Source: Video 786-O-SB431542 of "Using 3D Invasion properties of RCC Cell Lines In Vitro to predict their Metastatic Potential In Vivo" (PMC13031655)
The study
The authors grow human RCC cell lines as 3D spheroids, embed them in a hydrogel and film them. They compare this in vitro behaviour with how the same lines behave in chick embryo, zebrafish and mouse models.

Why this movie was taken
It is the drug-treated half of a pair; a separate video shows the 786-O control. A spheroid of 786-O cells (VHL-negative human RCC line), formed from about 3000 cells coated with magnetic nanoparticles, sits in a collagen I (3 mg/ml) plus fibronectin (10 µg/ml) hydrogel with the TGFβ receptor inhibitor SB-431542 (dose and time of addition not given in the main text). Single panel, greyscale, apparently transmitted light, with no fluorescent marker. Taken with a CELLCYTE X imager (4X). The printed clock runs from 00:00 to 90:00, read as hours:minutes; 46 frames, so about 2 h per frame (the methods state hourly imaging). Scale bar 100 µm.

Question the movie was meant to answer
With TGFβ receptor signalling inhibited, what do the cells of the spheroid do in the surrounding gel over time, compared with the untreated control?

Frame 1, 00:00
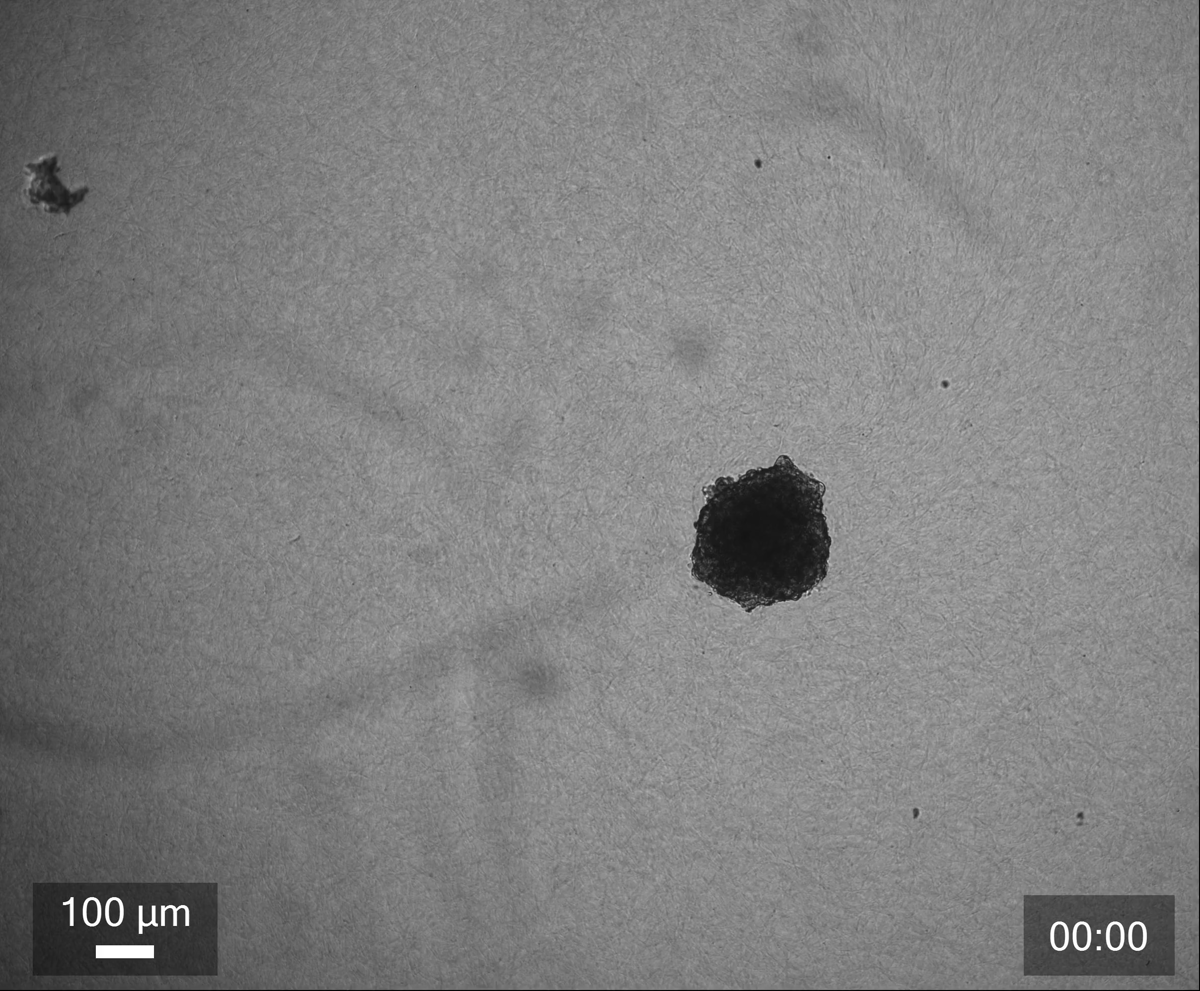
The 786-O cells start as a compact ball, held together by cell-cell adhesion and not yet committed to the matrix around them. The spheroid is about 240 µm across. Its centre is opaque because many cell layers, and probably the magnetic nanoparticles they carry, block the light, while individual rounded cells can be made out along its bumpy rim. No protrusions or detached invading cells are evident, so this is the pre-invasion state.

The surrounding collagen I forms a fine fibrous mesh that cells can grip through integrins, pull on and, with proteases, open up; the added fibronectin offers further integrin ligands. The fibres show no clear radial alignment toward the spheroid, suggesting that little traction has yet built up. The mesh is not uniform, however: off the upper flank away from the scale bar the fibres already share a direction more than elsewhere, probably set when the gel was cast.

786-O cells lack functional VHL, so HIF-2α stays active, and they are known to be rather mesenchymal. In many carcinomas, TGFβ acting through the ALK5 receptor kinase and SMAD2/3 sustains that programme; in 786-O cells, added TGFβ1 raises SMAD2/3 phosphorylation and about 2.5-fold more cells cross Matrigel (PMC5094972). SB-431542 blocks ALK5 (and the related ALK4 and ALK7), so the test is whether the rim cells still leave, and whether as single cells or connected strands. The inhibitor's effect can only be judged against the control movie.

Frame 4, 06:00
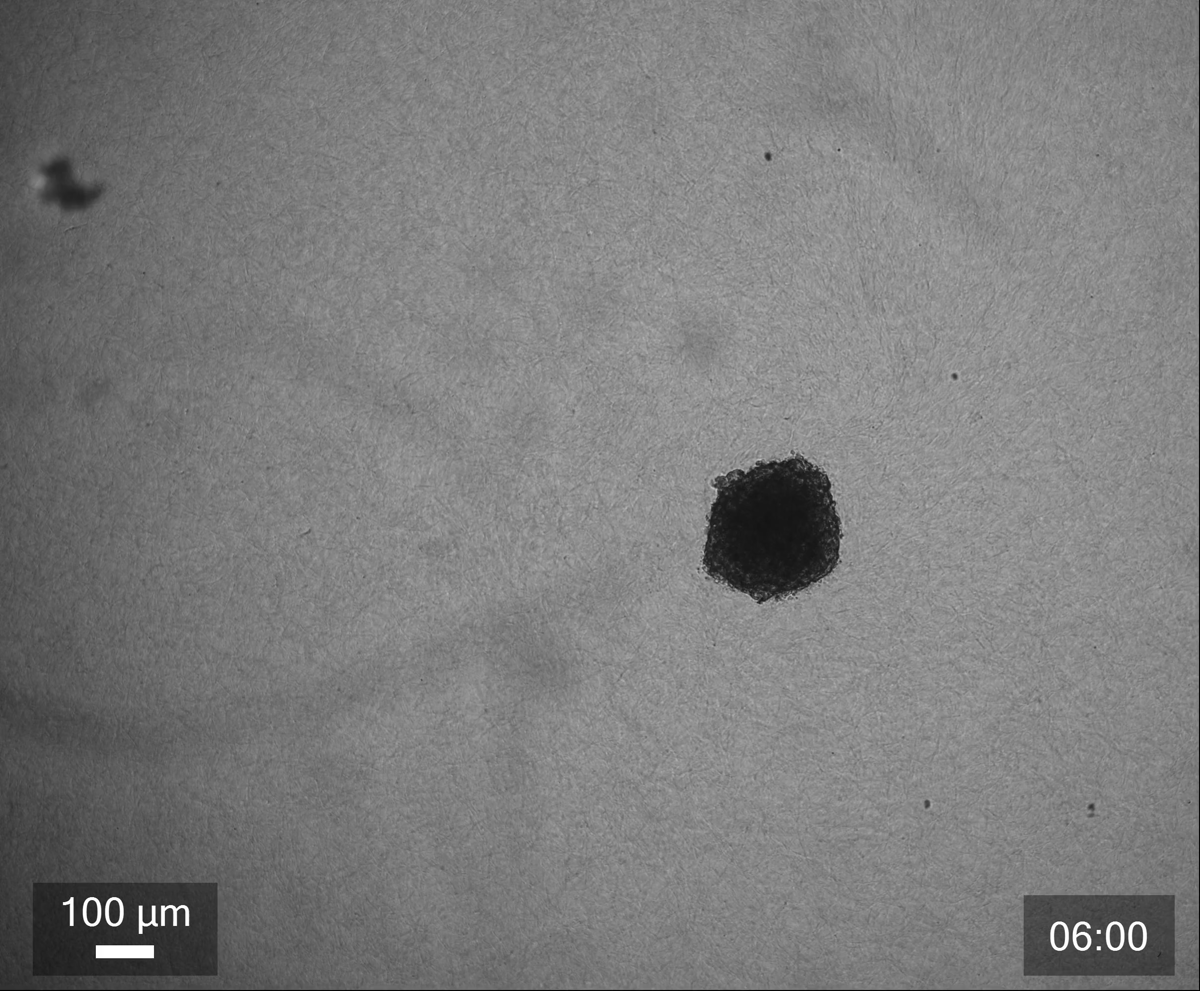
Over these six hours the 786-O cells remodel the spheroid's surface rather than leave it. The largest knob of rounded cells on the rim is still distinct at 02:00, has sunk into the outline by 04:00 and is hardly recognisable by 06:00, while a smaller cluster of round cells nearby persists. The rim cells are probably tightening their cadherin contacts and pulling on cortical actomyosin, which draws loosely attached cells in. Spreading of those cells over their neighbours would look similar.

The rim also becomes finely granular, which could be blebbing or the first short protrusions probing the collagen, though focus drifts too much to tell. No cell has detached or extended a strand, overall width is nearly unchanged, and the fibres still show no clear radial alignment. The spheroid's small displacement is shared by specks across the gel, so it is not migration. Such a lag could simply precede invasion, so it is not yet evidence that ALK5 inhibition is working.

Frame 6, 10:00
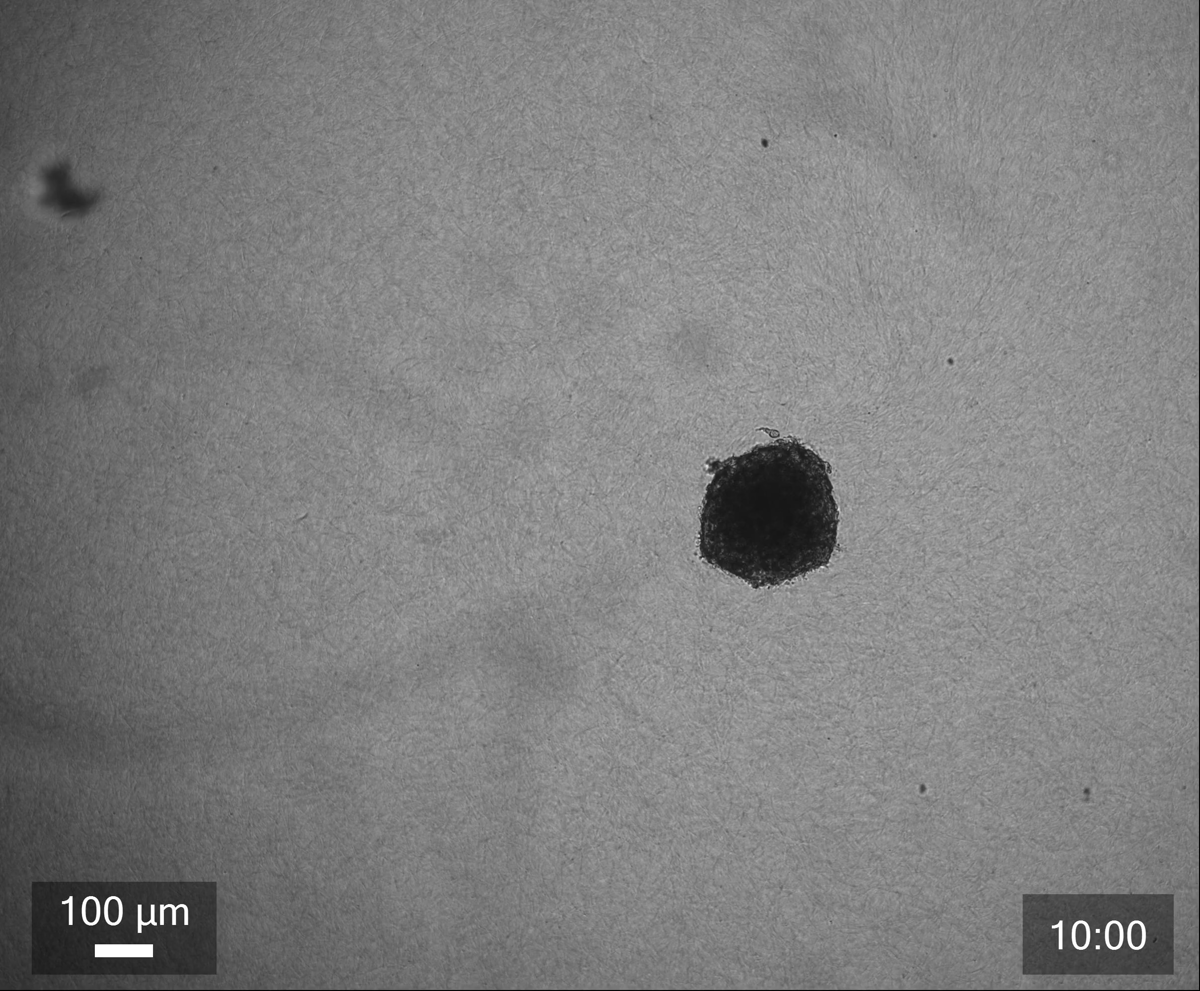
A 786-O rim cell now reaches into the collagen under ALK5 inhibition, ending the lag, although nothing has clearly left yet. By 08:00 the rim cells facing away from the scale bar have pushed short spiky projections into the gel. By 10:00 a slender body about 40 µm long lies just beyond that stretch of rim, with a rounded end roughly 12 µm wide and a thin process running along the spheroid's surface rather than straight outward. This could be a whole polarised cell or only the outer part of one that bends back to the rim. The process is probably anchored by integrins to collagen or fibronectin, as in mesenchymal movement. Gel shows between body and rim, but a link out of focus cannot be excluded, and one frame does not say which end leads.

The persistent cluster of round cells at the shoulder has become more compact and darker, while most of the rim stays closed, overall width is nearly unchanged and no strand has formed. So blocking the receptor does not stop rim cells from protruding; whether they can leave is still open.

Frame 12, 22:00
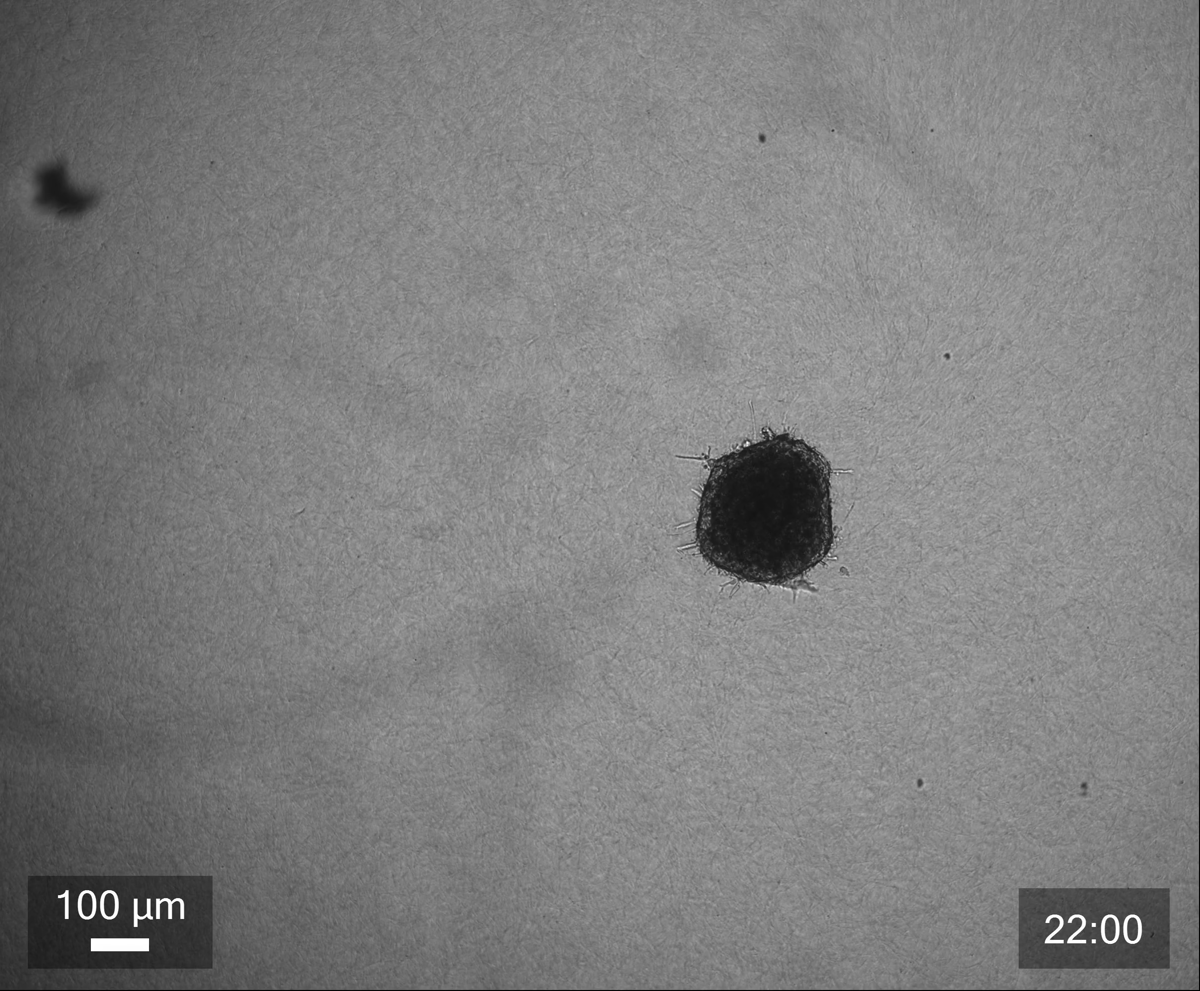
Under ALK5 inhibition, the 786-O rim cells now probe the collagen all around the spheroid, still mostly anchored to it. Short spikes spread along several stretches of rim from 12:00 to 16:00, then lengthen. By 22:00 slender, mostly radial processes reach about 30–60 µm, the longest including one at the shoulder with the round cells. Actin assembly and integrin grip on fibres probably drive them, but single protrusions and thin elongated cells cannot be told apart here. Some along the lower rim change length and direction between 18:00 and 22:00, suggesting extension and retraction, although focus could contribute.

The slender body seen at 10:00 reaches out and comes back: a stalk joins it to the rim at 12:00, it curls into a round, stalked body by 16:00 to 18:00, and by 22:00 round cells sit against the rim there. A small rounded cell or fragment appears just off the lower rim at 20:00 and remains there.

Between the spikes the edge has smoothed, probably through cell flattening and tighter contacts. The core's width is unchanged, so outgrowth has begun without dispersal.

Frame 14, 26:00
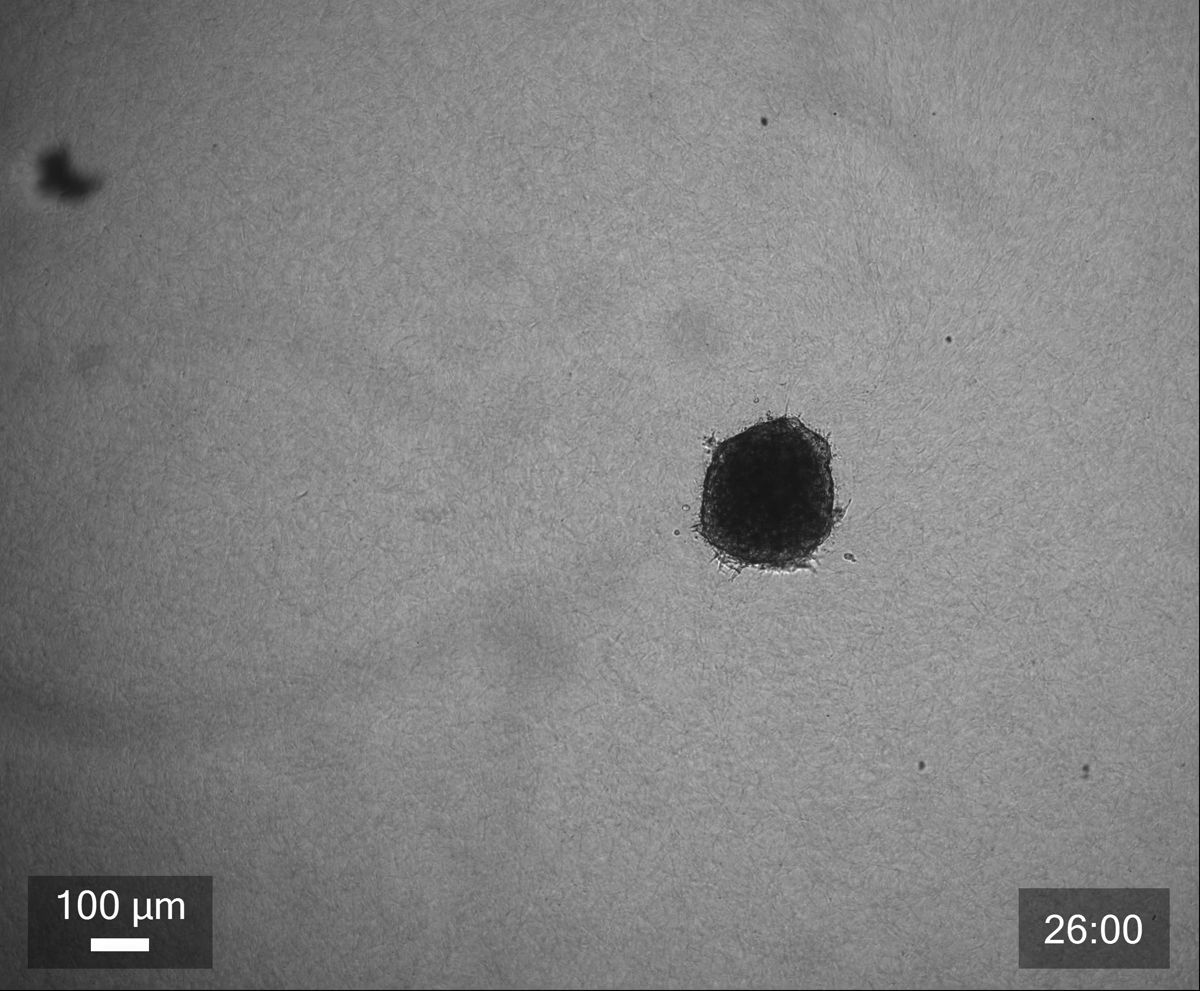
The 786-O rim cells lose most of their long processes over these four hours, so the first outgrowth under ALK5 inhibition proves unstable. The process at the shoulder is shorter at 24:00 and gone by 26:00, and the one on the opposite flank has already disappeared by 24:00. The lower rim stays active, keeping a fringe of short spikes, as does the flank near the earlier detached body.

Small round bodies about 10 µm across now lie 30–40 µm from the rim, two on one flank and one above the spheroid, close to where processes ended or ran at 22:00. Thin cells may have lost their grip on the collagen and rounded up, or retracting processes may have pinched off fragments; their small size suggests fragments, but dying cells remain possible. Some thin processes could also have slipped out of focus.

The core keeps its width, so no net dispersal has occurred. Weak adhesion or contractility under the inhibitor could explain the retraction, but untreated cells may probe and retract similarly.

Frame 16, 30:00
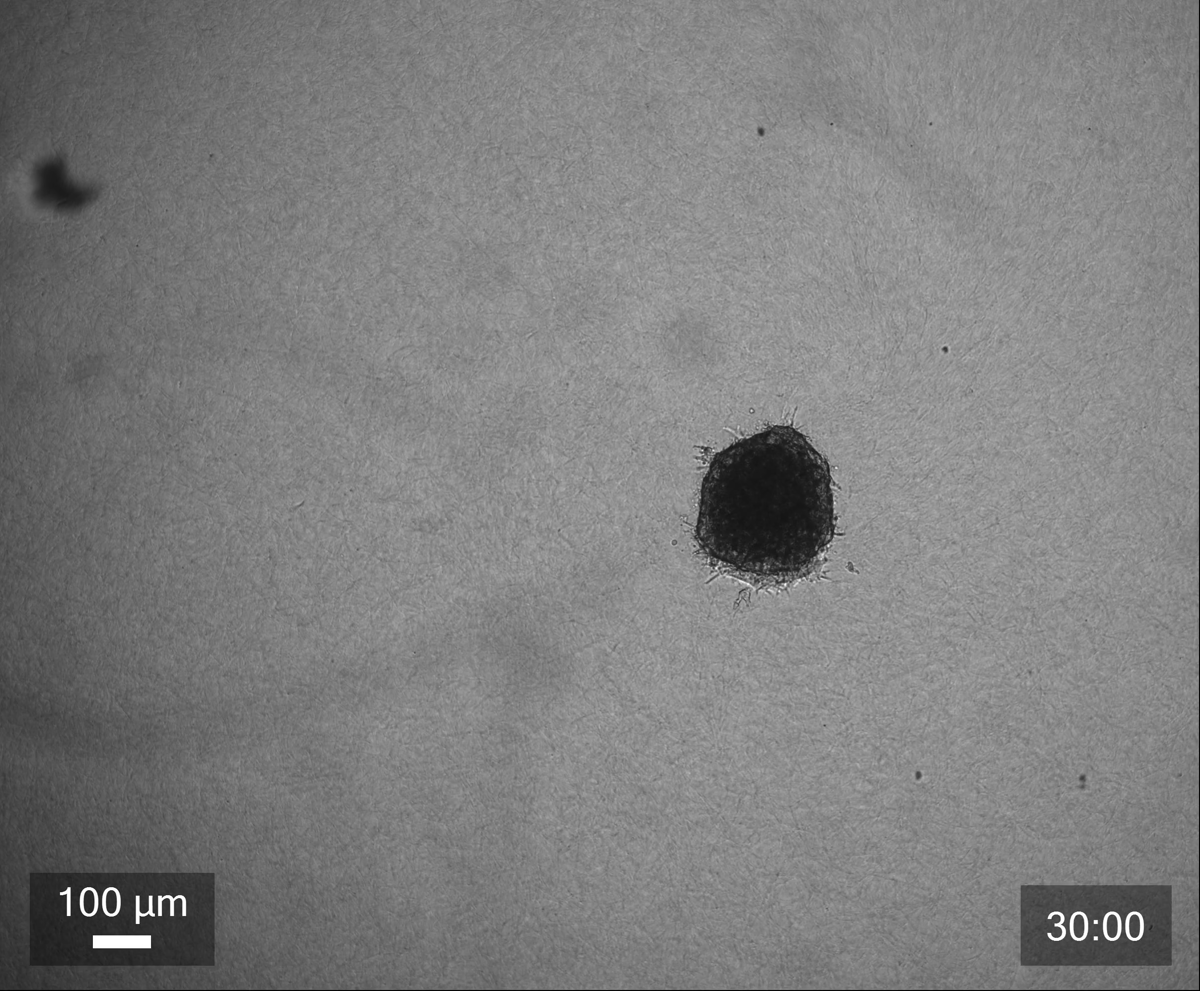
The 786-O rim cells renew their outgrowth under ALK5 inhibition, so the retraction by 26:00 was one phase of protrusion turnover rather than a lasting failure. By 30:00 slender processes about 20–35 µm long again stand out from the top and the shoulder with the round cells. One flank shows how fast they turn over: its process becomes a broader, forked extension at 28:00 and is reduced to short spikes by 30:00.

The lower rim advances most. A thin translucent fringe now extends some 30–40 µm beyond the dark core, probably flattened cells spreading side by side with spikes at their front, although a focus shift could exaggerate it. Just beyond it a branched body about 35 µm long reaches roughly 70 µm from the core, either a cell leaving or the tip of a cell still attached by an unseen link.

The small round body above the spheroid and the irregular one off the lower flank have hardly moved relative to the rim, which fits fragments or stalled cells better than migrating ones.

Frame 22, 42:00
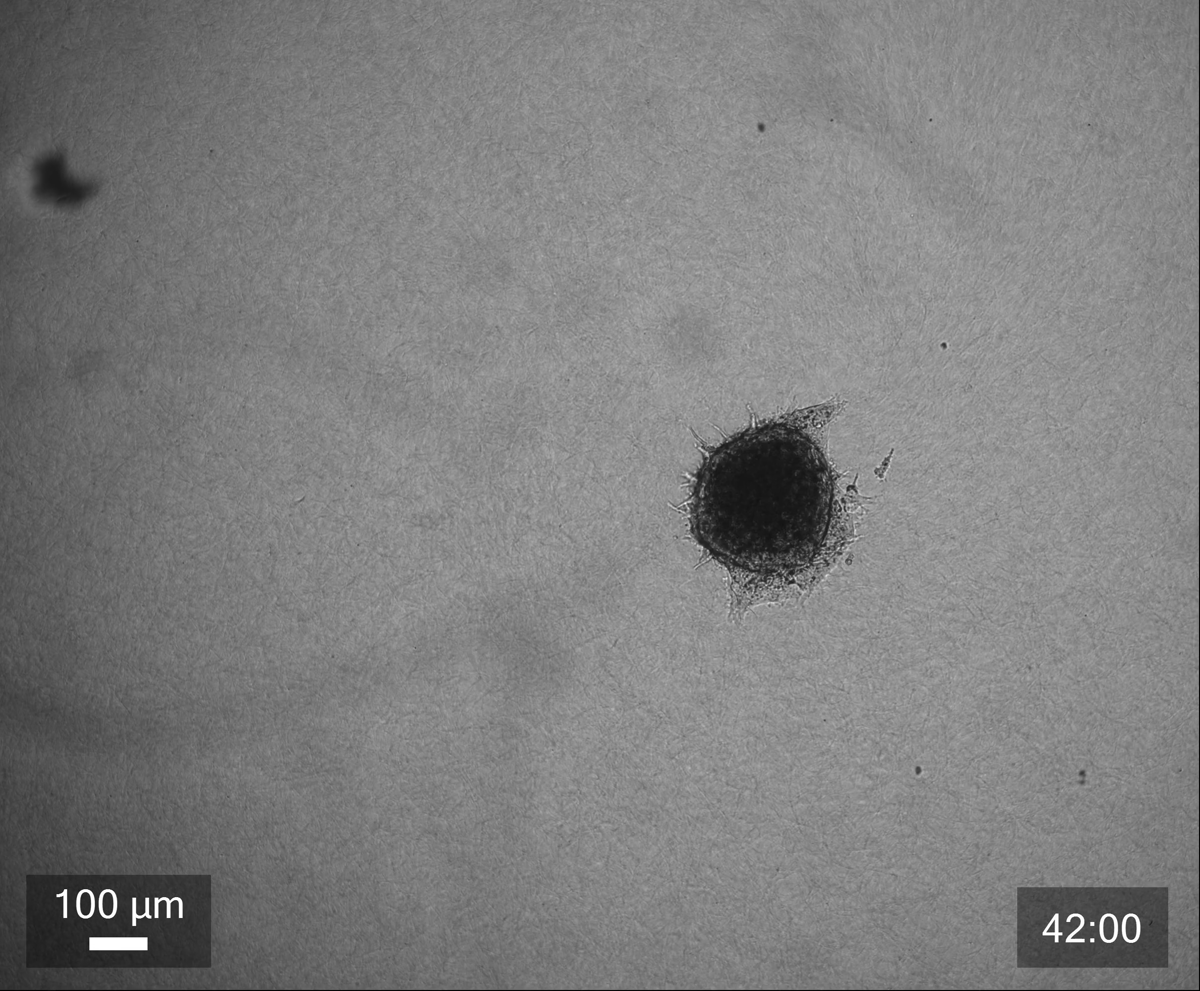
The 786-O cells now invade the gel under ALK5 inhibition, mostly as connected sheets, with one apparent single-cell escape. The lower fringe persists and advances, so it was not merely a focus effect: it becomes a continuous, granular sheet by 36:00 and by 42:00 extends about 50–60 µm beyond the core, with a pointed tip near 90 µm. A second wedge, built from the spiky top, leans outward by 40:00 to 42:00. Leading cells probably grip and pull on collagen while cadherin contacts keep followers attached.

On the flank away from the scale bar, a branched process appears at 36:00. By 38:00 to 40:00 it has the form of a spindle cell, with a swollen body, a forked front about 110 µm from the core and only a thin thread trailing to the rim. By 42:00 an elongated body about 55 µm long lies there with clear gel behind it, so this cell probably released its rear, although an unfocused link is possible. The opposite shoulder's long process shortens after 34:00, and that side keeps only spikes, so invasion is uneven. The core stays close to its starting width.

